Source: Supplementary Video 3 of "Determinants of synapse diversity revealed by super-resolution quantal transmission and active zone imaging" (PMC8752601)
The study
The authors image single-vesicle (quantal) transmission at the neuromuscular junction of dissected Drosophila third-instar larvae (muscle 4), locate each event with Gaussian fitting (QuaSOR), and relate transmission to active zone proteins, including Complexin.

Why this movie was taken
It shows the processing steps for one junction with motor neuron Complexin knockdown (OK6-Gal4>UAS-CpxRNAi). Postsynaptic SynapGCaMP6f reports calcium entering the muscle through glutamate receptors. Two motor axon types, Ib and Is, are outlined in different colours (orange, cyan); the frames do not say which is which. Grey is not analysed. First part, six panels: top, raw fluorescence, corrected ΔF with identified events circled in magenta, isolated events; bottom, cumulative QuaSOR map, current localizations, fitted models. Later, two panels, fast-forwarded: cumulative map (left), localizations (right). Red is spontaneous, cyan is evoked; ΔF runs blue (low) to red (high). Imaging is 20 frames/s, with nerve stimuli at 0.2 Hz; clock and stimulus number are printed (0.05 to 600 s, 100 stimuli). Scale bar 10 µm.

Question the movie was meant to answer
When Complexin is knocked down, where and how often do spontaneous and evoked transmission events occur along the two axons?

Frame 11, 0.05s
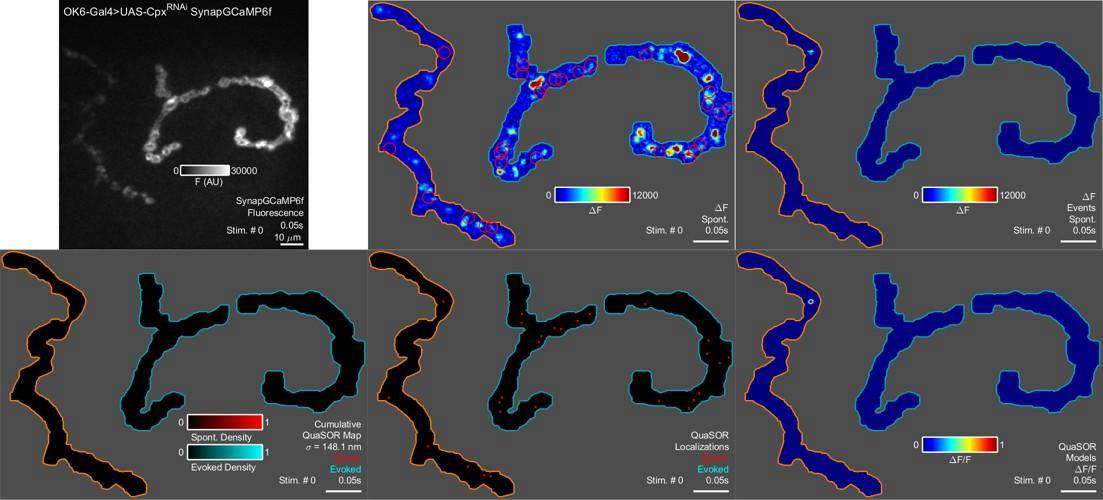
Two glutamatergic motor axons, Ib and Is, share one muscle fibre, and each forms a chain of boutons holding many active zones. When a vesicle fuses, its glutamate opens muscle receptors, and the entering calcium brightens SynapGCaMP6f beneath that release site, so the muscle reports where the neuron released. Normally, an action potential opens presynaptic calcium channels and synaptotagmin triggers fusion of primed vesicles. Complexin binds the assembling SNARE complex; in fly motor terminals, other work shows it both restrains spontaneous fusion and supports evoked release [PMC9846329]. Knocking it down in the neuron tests how this changes each release mode, site by site.

No stimulus has been given yet (stimulus 0), but both terminals are already releasing: about thirty spontaneous fusions are marked, more of them on the brighter, branched axon. They did not all occur in this 50 ms, because each marker stays up for about 0.45 s and appears shortly before its calcium peak; that is why many circles are still empty. Such crowding fits a weakened fusion clamp, though there is no control here. Several intense calcium spots are uncircled, probably signals persisting from fusions before the recording began. The paper's companion video of this same junction labels the brighter, branched axon Ib and the dimmer, unbranched one Is, so the stronger postsynaptic reporter lies under the Ib boutons. The cumulative map is still essentially empty.

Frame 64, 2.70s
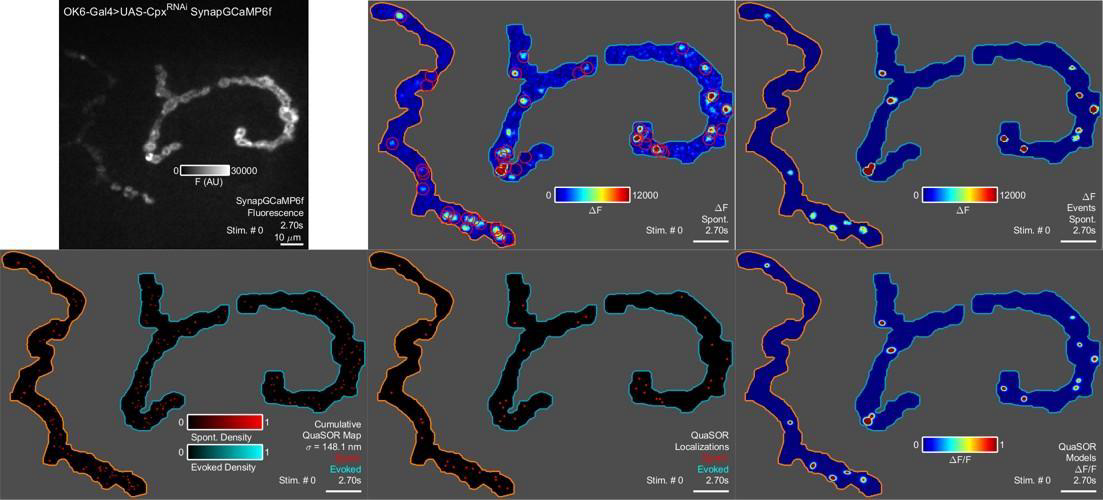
Both axons keep releasing vesicles without any stimulus (counter still 0), and the active sites change from moment to moment, at roughly 70 fusions per second over the two axons together. Most of the intense calcium present at the start has faded by 0.50 s, while other sites have lit. A typical event peaks within about 0.1 s and falls to half in about a quarter of a second, which fits brief receptor opening followed by calcium clearance, and supports reading the early uncircled spots as leftovers from earlier fusions. The sites fire in scattered, shifting sets with no sudden rise along a whole axon, which argues against hidden action potentials and for independent fusion at individual active zones.

The cumulative map now holds spontaneous points along both axons, so the high rate is not confined to one input. The far end of the dimmer axon and the hooked ends of the brighter one are repeatedly active, and at 2.25 s several neighbouring sites overlap at the outer bend. Losing Complexin's clamp probably lets primed vesicles fuse on their own across many active zones. In Complexin-null larvae, miniature events have been recorded at about 80 per second [PMC8026252], a similar order, though from a stronger manipulation and another method. At 2.7 s it is too early to rank sites.

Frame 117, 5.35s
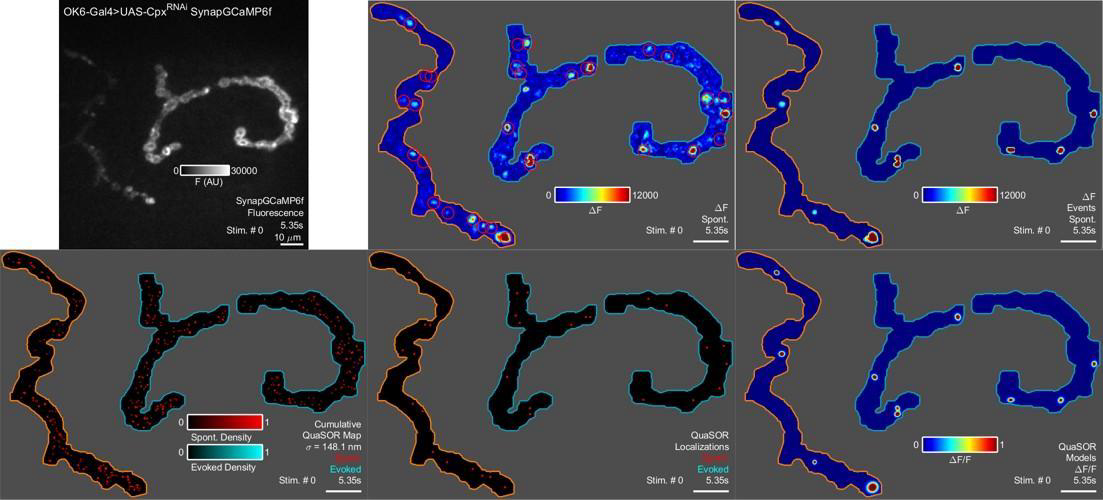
Spontaneous fusion continues at a high rate with the stimulus counter still at 0, and some stretches of terminal now look more active than others. The cumulative map has thickened along both axons, most noticeably at the far end of the dimmer axon, where events recur within a few micrometres. The brighter axon's inner hook end falls nearly quiet around 3.6 s, then produces an intense pair of spots by 4.90 s, while other regions keep their own timing. That patchiness fits release controlled locally, with each active zone probably drawing on its own primed vesicles.

At 5.35 s the dimmer axon's tip gives a calcium rise strong enough to saturate the ΔF scale, despite its weaker resting signal. A large quantum, or several near-coincident fusions, could explain it. Release probability may really differ along the axon, but reporter level and focus could also make this end easier to detect.

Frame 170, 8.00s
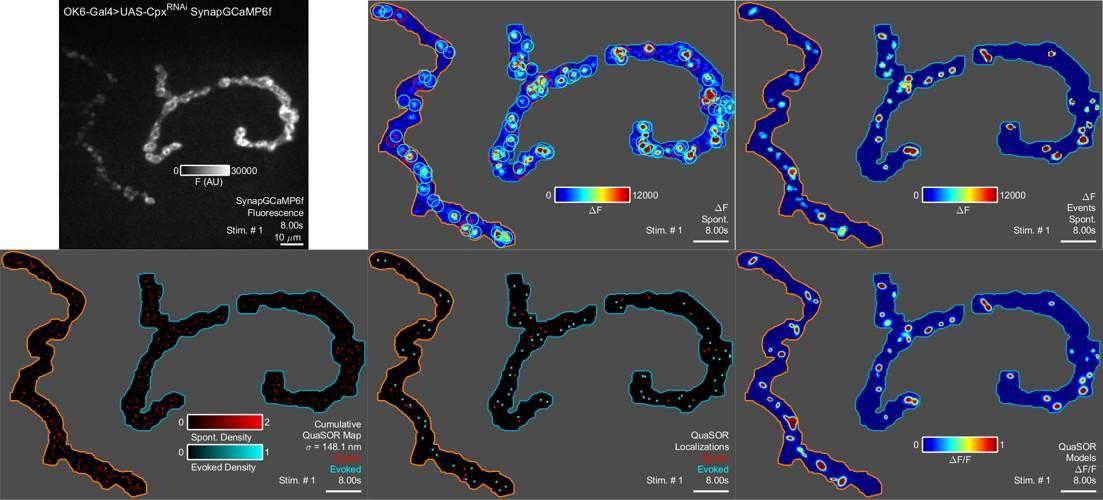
The first nerve stimulus now drives many active zones on both axons to release together, on top of the scattered, independent firing seen until then. The counter steps to 1 at 7.95 s; in the next 50 ms frame calcium under both axons jumps, by more than three times any earlier frame-to-frame rise, and most evoked sites have their steepest rise within two frames. An action potential invading both axons and opening their calcium channels would explain this synchrony, and it strengthens the earlier case against hidden action potentials. Evoked localizations, roughly sixty, run the length of both axons but leave gaps, as expected if each active zone releases only with some probability. Complexin knockdown therefore leaves synchronous release working, though whether it is weakened cannot be judged without a control. At about 70 spontaneous fusions per second, some fifteen would fall by chance into a 0.2 s window, so up to about a quarter of the events called evoked could be coincidences.

Before the stimulus, the dimmer axon's tip fired intermittently, strong at 6.25 and 7.10 s but weak between, and it responds again now. The spontaneous density scale doubled by 6.65 s, suggesting some sites, or very close neighbours, have released repeatedly. The dimmer axon's evoked events look stronger in ΔF/F than in ΔF, largely because its resting signal is low.

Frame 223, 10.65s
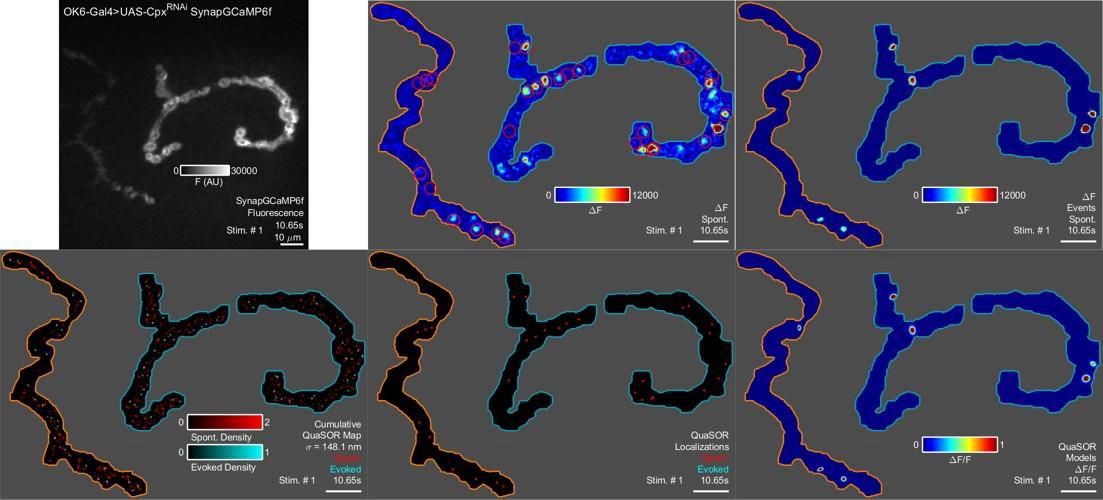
Both axons fall back from the synchronous volley to scattered, independent spontaneous fusion, and the counter stays at 1. By 8.45 s the evoked calcium signals have largely cleared and every new localization is scored as spontaneous, so the action potential triggers only a brief burst. The terminals are not exhausted: fusion continues at many sites at about its earlier rate, suggesting that one impulse uses only part of the releasable vesicle supply. Delayed, asynchronous evoked release would be scored here as spontaneous, but there is no surplus of spontaneous events in the second after the volley, so no decaying tail stands out.

Release remains patchy. The dimmer axon's tip quiets as the volley decays, fires strongly again from about 8.7 s, and then shows gaps near 9.2 and 10.2 to 10.5 s, while its upper stretch fires only occasionally. On the brighter axon, broad saturating signals appear along the outer arch at 8.90 s and at the inner hook end at 9.35 s, probably near-coincident fusions at neighbouring sites. The inner hook end then quiets by 10.20 s and is active again at 10.65 s. The cumulative map now carries evoked points among the spontaneous ones on both axons, but one stimulus cannot show whether the same sites favour both modes.

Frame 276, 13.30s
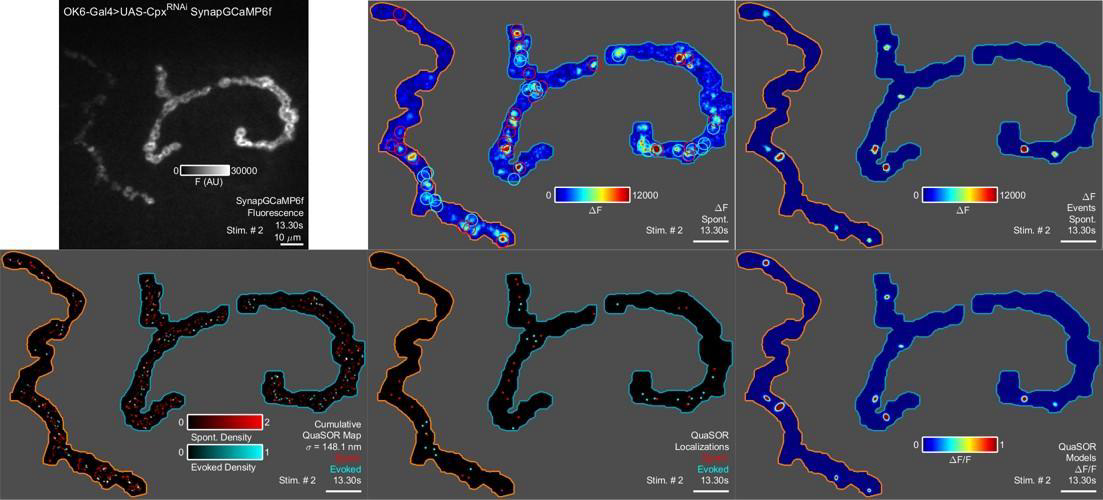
The second stimulus again recruits many active zones on both axons together, against continuing spontaneous fusion. Until 12.40 s every localization is spontaneous. The brighter axon's inner hook end is active through most of this stretch, and the dimmer axon's tip gives crowded, saturating signals at 12.40 s, so these stretches remain repeatedly active.

The counter steps to 2 at 12.90 s, 4.95 s after the first stimulus, and calcium under both axons rises steeply over the next two frames, with most evoked sites rising at 12.95 to 13.00 s. Evoked markers at 12.85 s, still without calcium at many sites, and those remaining at 13.30 s belong to this one volley, because each marker is shown from just before its event until about 0.3 s after. The later markers, at the branch point and the dimmer axon's middle, are therefore no sign of delayed release, and the impulse again triggers a brief, synchronous burst. About as many sites respond as to the first stimulus, somewhat under sixty, but only a minority are the same ones. That fits a low release probability at each active zone, with a different random subset responding each time. Evoked density still tops out at 1, so precise reuse of sites is not yet apparent.

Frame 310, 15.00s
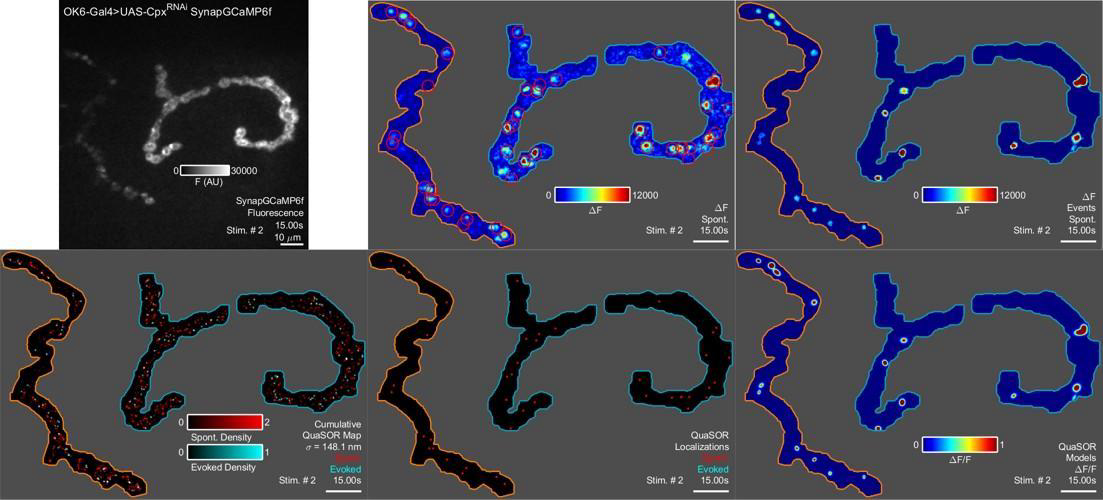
Both axons return to independent spontaneous fusion after the second stimulus: by 13.60 s every new localization is scored spontaneous, with the counter still at 2. Spontaneous events do not become more frequent in the half second after the volley, so no delayed, asynchronous component is evident, although a small one could hide in so busy a background.

The dimmer axon fires sparsely until 14.15 s, then a run of neighbouring sites in its lower half lights at 14.45 s, the tip at 14.70 s and the upper stretch by 15.00 s. The tip itself goes dark for about a second, from roughly 13.7 to 14.65 s. Brief vesicle depletion after the volley could cause such a lull, but the same tip fired strongly again less than a second after the first stimulus, so a chance gap is the simpler reading. The brighter axon keeps releasing throughout, with saturating events moving between the branch point, the outer arch, the lower hook and, by 14.80 s, the loop's inner end. Many sites are leaky, so the weakened clamp acts broadly, but 15 s cannot show whether a few leak much more than the rest.

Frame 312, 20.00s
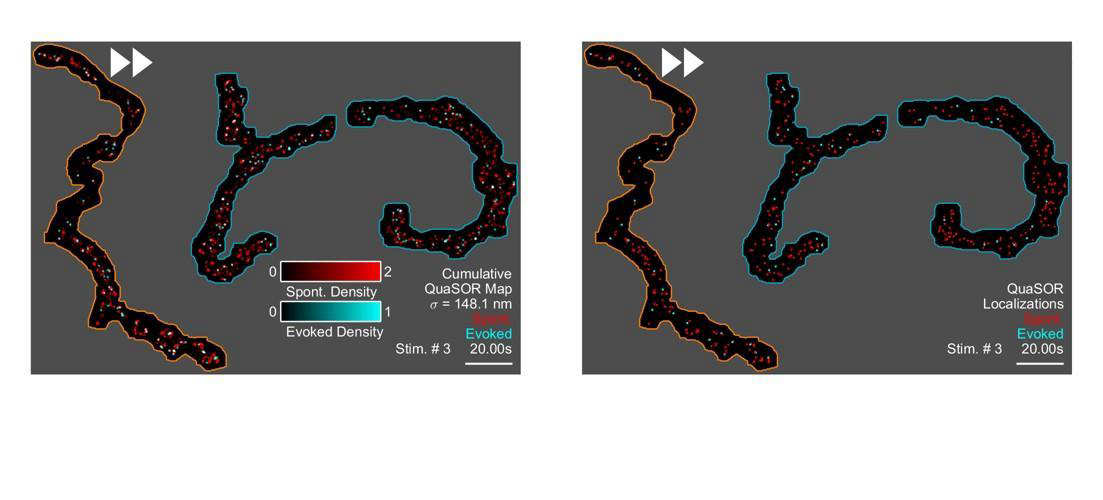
Over roughly one stimulus cycle, both axons release far more vesicles spontaneously than in response to the third action potential. The localization view now appears to pool about 5 s of events rather than one 50 ms frame, so its sudden crowding is not a burst. Evoked points are sparser and lie on both axons, as expected when one brief calcium influx competes with seconds of continuous leak.

Spontaneous fusion covers nearly the whole brighter axon, densely at the outer bend and lower hook, which supports many leaky active zones over a few hyperactive ones. The dimmer axon's lower half and tip again release more than its winding middle, so that unevenness persists, though detection may contribute.

Some whitish points in the cumulative map suggest spontaneous and evoked fusions at the same or adjacent sites, probably drawing on shared primed vesicles. In such a crowded map, however, chance overlap remains possible, and evoked density still tops out at 1.

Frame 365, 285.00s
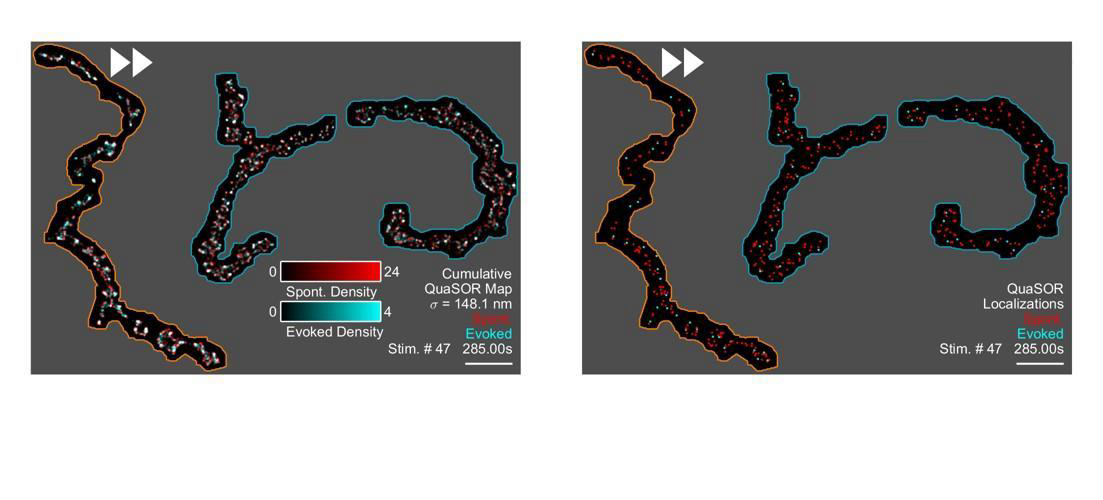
Over 44 further stimuli, both axons sustain spontaneous fusion with no visible rundown: the top of the spontaneous density scale climbs almost evenly, from 2 to 24, and the number of spontaneous points in each pooled view stays level on both axons. Vesicle recycling and re-priming are probably keeping pace with the leak.

The cumulative map sharpens into recurring spots instead of filling in, so fusion returns to fixed places, most likely individual active zones. Leak is therefore widespread, but some sites fuse far more often; other work finds that loss of Complexin promotes a high-activity state at a subset of active zones [PMC9846329]. Evoked density now reaches 4, showing that evoked release also reuses sites, which the early map could not reveal. Many spots carry both modes, especially at the dimmer axon's tip, where they group in clusters. That overlap agrees with the reported link between the two modes at single active zones after Complexin knockdown, which is absent when Complexin is present [PMC9846329].

The dimmer axon's winding middle looks richest in evoked release, but the two scales are normalized separately. Spontaneous events still outnumber evoked ones there several-fold, only by less than at the tip, so the balance between modes probably shifts along the axon. Some pooled views hold no evoked points because stimuli come in groups of five, 5 s apart, with a 10 s gap between groups.

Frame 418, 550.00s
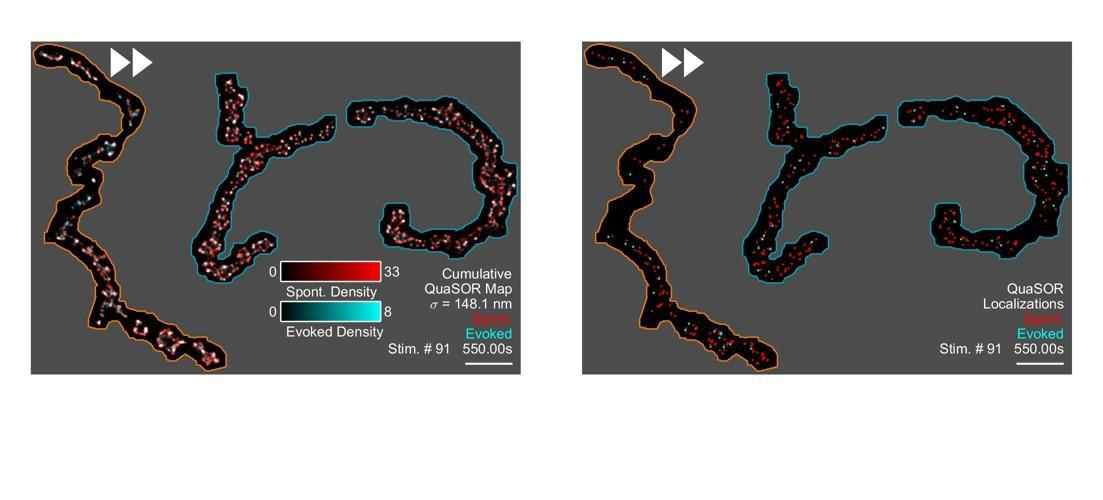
The dimmer axon's winding middle abruptly stops reporting release soon after 360 s, while the brighter axon keeps its full spontaneous rate. In the middle, spontaneous points fall from about 14 per pooled 5 s view to about 2 between 365 and 450 s, and evoked points also become rare. The lower stretch dims more mildly, and the middle partly returns from 455 s without reaching its earlier level by 550 s. The steps fall at the joins between successive 30 s recordings and affect both release modes at once, so a focus shift that hides this faint stretch is the likeliest cause. Failure of release there is possible but would not be expected to start and stop at those joins.

The top of the spontaneous density scale rises only from 24 to 33 over 44 more stimuli, less than half its earlier climb. Most of the hottest spots lie at the dimmer axon's lower end, which also yields fewer points after 360 s, so poorer detection may explain part of this. The scale was already climbing more slowly before then, however, so partial depletion or slower re-priming at the leakiest sites remains possible. The brighter axon's steady count argues against a general rundown.

Evoked density doubles to 8, roughly in step with stimulus number, so the most responsive evoked sites show no decline. The map's apparent shift toward spontaneous release partly reflects the rescaled ranges. At the dimmer axon's tip, recurring spots form small rings, probably active zones distributed around individual boutons.

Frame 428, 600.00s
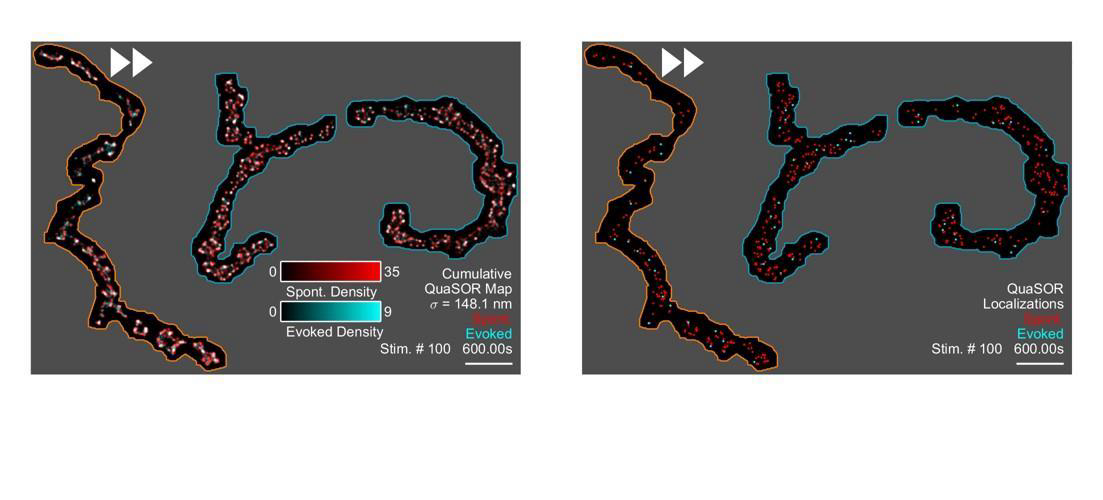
Both axons end the recording still leaking vesicles and still answering stimuli, so neither release mode collapses over 600 s. The dimmer axon's winding middle reports spontaneous fusion again from 575 s, at about 10 to 14 points per pooled view, close to its rate before the dropout. Such a prompt return in the first view of a new recording favours a detection change over a lasting loss of release there. The top of the spontaneous density scale rises from 33 to 35, so the hottest sites are still adding events.

The pooled view at 575 s contains only spontaneous points, because it covers the start of a recording, before its first stimulus, yet both axons remain crowded. Across the movie, such stimulus-free views hold as many spontaneous points as the views that include a stimulus. Most of the leak therefore does not depend on an action potential in the preceding seconds, as expected if primed vesicles fuse through a weakened Complexin clamp.

Evoked density reaches 9 after 100 stimuli, still tracking stimulus number. If density approximates event counts, the best evoked sites release on roughly one stimulus in ten. The cumulative pattern hardly moves: leak is broad but uneven, and many spots carry both modes. Without a control, the size of the knockdown effect remains unknown.

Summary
Two glutamatergic motor axons, Ib (brighter, branched) and Is (dimmer), contact one muscle fibre. When a vesicle fuses, muscle receptors admit calcium and SynapGCaMP6f brightens beneath that site. With neuronal Complexin knocked down, both axons release spontaneously from 0.05 s, before any stimulus, at roughly 70 fusions per second together. Active zones fire in scattered, shifting sets, which argues against hidden action potentials. The first two stimuli (7.95 and 12.90 s) each drive fifty to sixty sites on both axons within about 0.1 s, in mostly different sets, and spontaneous firing then continues with no surplus of delayed events. By 285 s the cumulative maps have condensed into recurring spots, probably individual active zones, many carrying both modes. Top spontaneous density rises from 2 to 24 by 285 s, then more slowly to 35 at 600 s, while top evoked density rises from 4 to 9. Soon after 360 s the Is axon's middle almost stops reporting both modes, partly returns from 455 s and largely recovers from 575 s, probably a focus change; the Ib rate stays constant. Probably, a weakened clamp lets primed vesicles leak while synaptotagmin-triggered release persists.

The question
The movie answers much of it. Spontaneous fusion is frequent and widespread: in the first 15 s, roughly 50 events per second on Ib and 20 to 30 on Is. It is dense at Ib's outer bend and hooks and at the Is axon's lower half and tip. Evoked events also span both axons, but at 50 to 60 per stimulus they are several times fewer per unit time, and up to about a quarter could be chance spontaneous fusions. If density approximates event counts, the busiest evoked sites release on roughly one stimulus in ten. The companion video of this junction identifies the axons. The movie includes no control, so the knockdown's effect cannot be measured here; other work reports that Complexin knockdown makes spontaneous and evoked release correlate across active zones, which they otherwise do not [PMC9846329].

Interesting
First, before 360 s the Is axon's middle has a lower ratio of spontaneous to evoked events than its tip, by a little under twofold, although spontaneous events still predominate. Active zones may differ in residual Complexin or other proteins. Confidence is low to moderate, since weak reporter signal may hide events. Staining Complexin and Bruchpilot at the mapped sites would test it.

Second, peak spontaneous density slows after 285 s while Ib's total spontaneous count stays flat and peak evoked density keeps pace with stimulus number. The hottest sites lie mostly at the Is axon's lower end, where detection also fell after 360 s, so focus explains at least part; limited re-priming at the leakiest sites may add to it. Confidence is low. Per-site rates corrected for local baseline fluorescence would help.

Third, despite the heavy leak, evoked release stays tightly synchronous, and no extra fusion follows either stimulus that can be resolved in time. I am moderately confident that any delayed component is small, but two stimuli are few. Stimulus-locked latency histograms over all 100 stimuli, with control larvae, would decide.

